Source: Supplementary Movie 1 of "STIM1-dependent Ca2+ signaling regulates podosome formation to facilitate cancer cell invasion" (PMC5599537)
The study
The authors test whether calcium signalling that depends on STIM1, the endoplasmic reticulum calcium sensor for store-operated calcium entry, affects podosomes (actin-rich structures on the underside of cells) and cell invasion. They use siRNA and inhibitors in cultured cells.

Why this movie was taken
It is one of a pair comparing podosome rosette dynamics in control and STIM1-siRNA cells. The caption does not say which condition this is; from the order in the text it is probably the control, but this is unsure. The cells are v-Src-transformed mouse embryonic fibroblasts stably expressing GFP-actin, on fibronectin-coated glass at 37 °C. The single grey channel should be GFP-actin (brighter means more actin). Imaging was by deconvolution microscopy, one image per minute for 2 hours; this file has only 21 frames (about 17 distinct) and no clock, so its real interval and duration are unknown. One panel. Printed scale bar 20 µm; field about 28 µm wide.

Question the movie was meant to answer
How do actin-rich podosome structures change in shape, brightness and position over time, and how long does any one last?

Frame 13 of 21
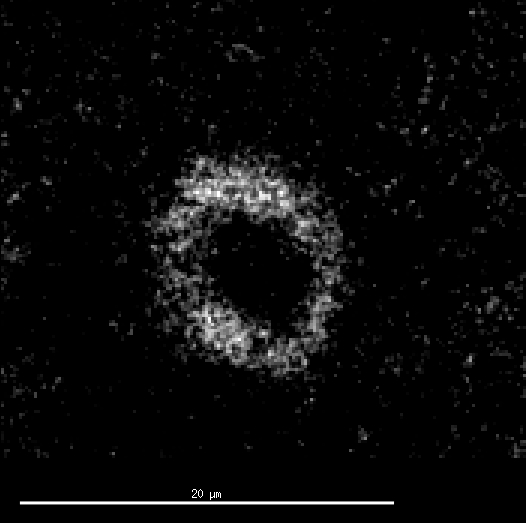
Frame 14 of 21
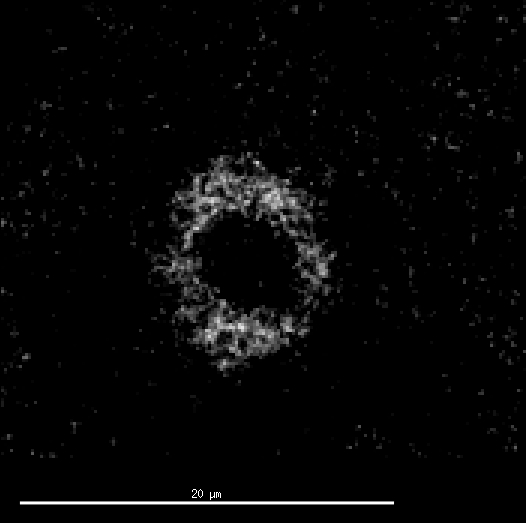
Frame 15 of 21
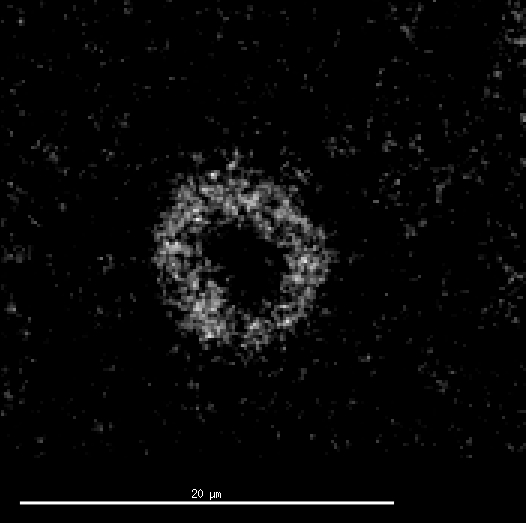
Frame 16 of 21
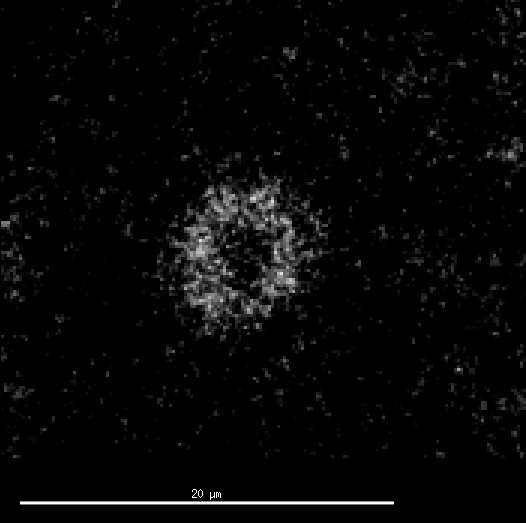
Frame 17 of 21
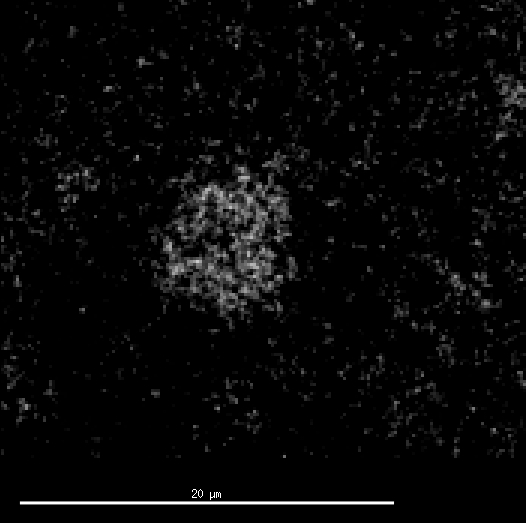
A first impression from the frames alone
The actin front reverses onto ground it had already cleared, unlike a simple outward wave. In v-Src fibroblasts rosettes are known to expand by outer assembly and inner loss. Here the ring stops at about 12-13 µm, then GFP-actin reappears inside: locally in frames 12 and 14, around most of the inner margin in frames 15-16, and across the hollow in frame 17. Frame 16 also shows sparse actin left outside the dense band where the older band stood, which suggests loss outside with new actin inside rather than pulling alone. Inference: an outward wave with a refractory wake should not normally turn back while its wake is still refractory. Either the cleared ground regained competence after several frames, or the rosette is a bounded domain whose edge can move both ways.

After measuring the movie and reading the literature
Actin ring closes inward before it vanishes
In both movies a ring of actin in a Src-transformed fibroblast widens around an empty middle, then closes back over that middle and fades, which is how the authors themselves define the ring's disassembly.

No test here can say whether actin is rebuilt inside the ring or pulled in: that needs marked actin or inhibitors, and the movies have neither. What can be said is simpler.

In 2 of 2 rings, one per movie, an actin ring in a v-Src fibroblast widens around an empty middle, closes over it and vanishes. In Movie 1 a fixed patch in the hollow read 39.8 at frame 8, 0.6-1.5 in frames 11-14 (below mean background), then 44.8 and 51.2 at frames 16 and 17, above any background patch. The inner edge moved from 2.8 µm at frame 13 to nothing at frame 17; the outer edge followed from 5.4 to about 3 µm. Drift alone does not account for this. In Movie 2, printed as the STIM1-knockdown strip of Fig. 7b, the hollow fills, partly reopens and fills again.

Several measurements weaken the reversing-front reading. Sparse actin left outside at frame 16 is within background noise, and a residue of 10% of the old band would have stood out. The inner traces named for frames 12 and 14 do not show in the patch. Density between frames 15 and 16 stays at 0.94-0.98 rather than rising to 1.29-1.38 as conserved pulling predicts, and a synthetic contraction is detected. But total brightness jumps between frames by as much as the effect sought, and starting from frame 14 the predicted rise is only 0.99-1.17. So this neither supports a reversing front nor excludes pulling. Net loss by frame 18 is clear. In Movie 2, total is about conserved while the hollow fills, then rises as it reopens, so pulling alone does not cover that ring either.

The refractory argument is also weak: the ground was dark for four frames, and no recovery time is known here (inference).

The source paper already reports the event. Its Methods define disassembly as collapse of the ring toward its centre before dissolving, and its Discussion links contraction to podosome disassembly. Fig. S3 shows phospho-myosin at the rim of fixed knockdown rosettes, which tests nothing about closing. A mismatch stands against generality: the Fig. 7b control ring ends as an open C, not as Movie 1's filled patch.

The nearest biology elsewhere is dorsal ruffles, which expand, reverse and contract without needing contractility in the model, and Dictyostelium ventral waves that change direction. Expansion by outer assembly and inner loss is known for these rosettes. What is left as new is one measured refilling of cleared ground, mechanism open. The finding is real but ordinary.

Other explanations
1. Front reversal: new actin inside, old lost outside (about 20-25%). For: ground empty for at least four frames refills; no density rise. Against: contraction with loss predicts the same; the claimed outer residue is absent to within noise, limiting it to below about 10% of the old band.
2. Conserved contraction (about 15%). Against in Movie 1: density ratios, but within frame-to-frame brightness noise. In Movie 2 f6-7, with cytoplasm subtracted, total is roughly conserved (x1.05), area x0.89, density x1.25 where 1.13 was expected, so it is compatible but not exact. Against it there: f7-8 total rises x1.28 while area grows x1.24 at unchanged density, which needs added signal.
3. Focus or height change in a tall structure (5-10%). For: brightness jumps; rosettes are tall in Fig. 6a. Against: fine texture relative to mean is steady in f14-17 (0.21-0.23), and the closing is progressive from all sides.
4. Drift alone: rejected.
5. Closing dorsal ruffle (about 5%). Same geometry as published ruffles; no height data in these movies, so untested.

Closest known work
Nearest: PMC5599537 (source, opened): same cells and movies; inward collapse is its definition of disassembly. Left as new: only the measured refilling of ground clear for at least four frames, in 1 ring, with no mechanism.
PMC3857171 (passages opened): v-Src MEF rosettes expand by outer assembly and inner disassembly; the passages read do not describe inward return.
PMC5765046 (passages opened): rosettes in Src-transformed fibroblasts nucleate, are maintained and disassemble, or divide; no front reversal in the passages read.
PMC5481797 (passages opened): dorsal ruffles in fibroblasts expand, reverse and contract centripetally, modelled as counter-propagating fronts without contractility. Same geometry, different structure.
PMC2851664 (passages opened): ventral actin waves in Dictyostelium change direction, enclosed and external areas growing or shrinking reciprocally. Different organism.

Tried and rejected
Outer residue at f16: within noise, with a sensitivity check. Density test for new assembly: sensitive to a synthetic contraction, but not decisive because brightness noise equals the effect. My earlier statement that Movie 2 f6-7 conserves total used a background that left cytoplasm in; with cytoplasm subtracted it is x1.05 with density x1.25 against 1.13 expected. My earlier 'five to six frames' of darkness is narrowed to four: f9-10 still read above mean background.
First segmentation broke rings and was replaced (a check by); open-ring frames 6, 7, 11 (Movie 1) and 3 (Movie 2), and failed frames 2 and 12 (Movie 2), were not used for areas from a check. A check prints Movie 2 areas with Movie 1's scale; a check uses the right one (20 µm = 249 px). Rigid drift rejected. No repeated frames in 5-21. White clipping negligible in Movie 1, under 1% in Movie 2. The fixed core in Movie 2 is confounded by migration after f8; later filling is by eye.

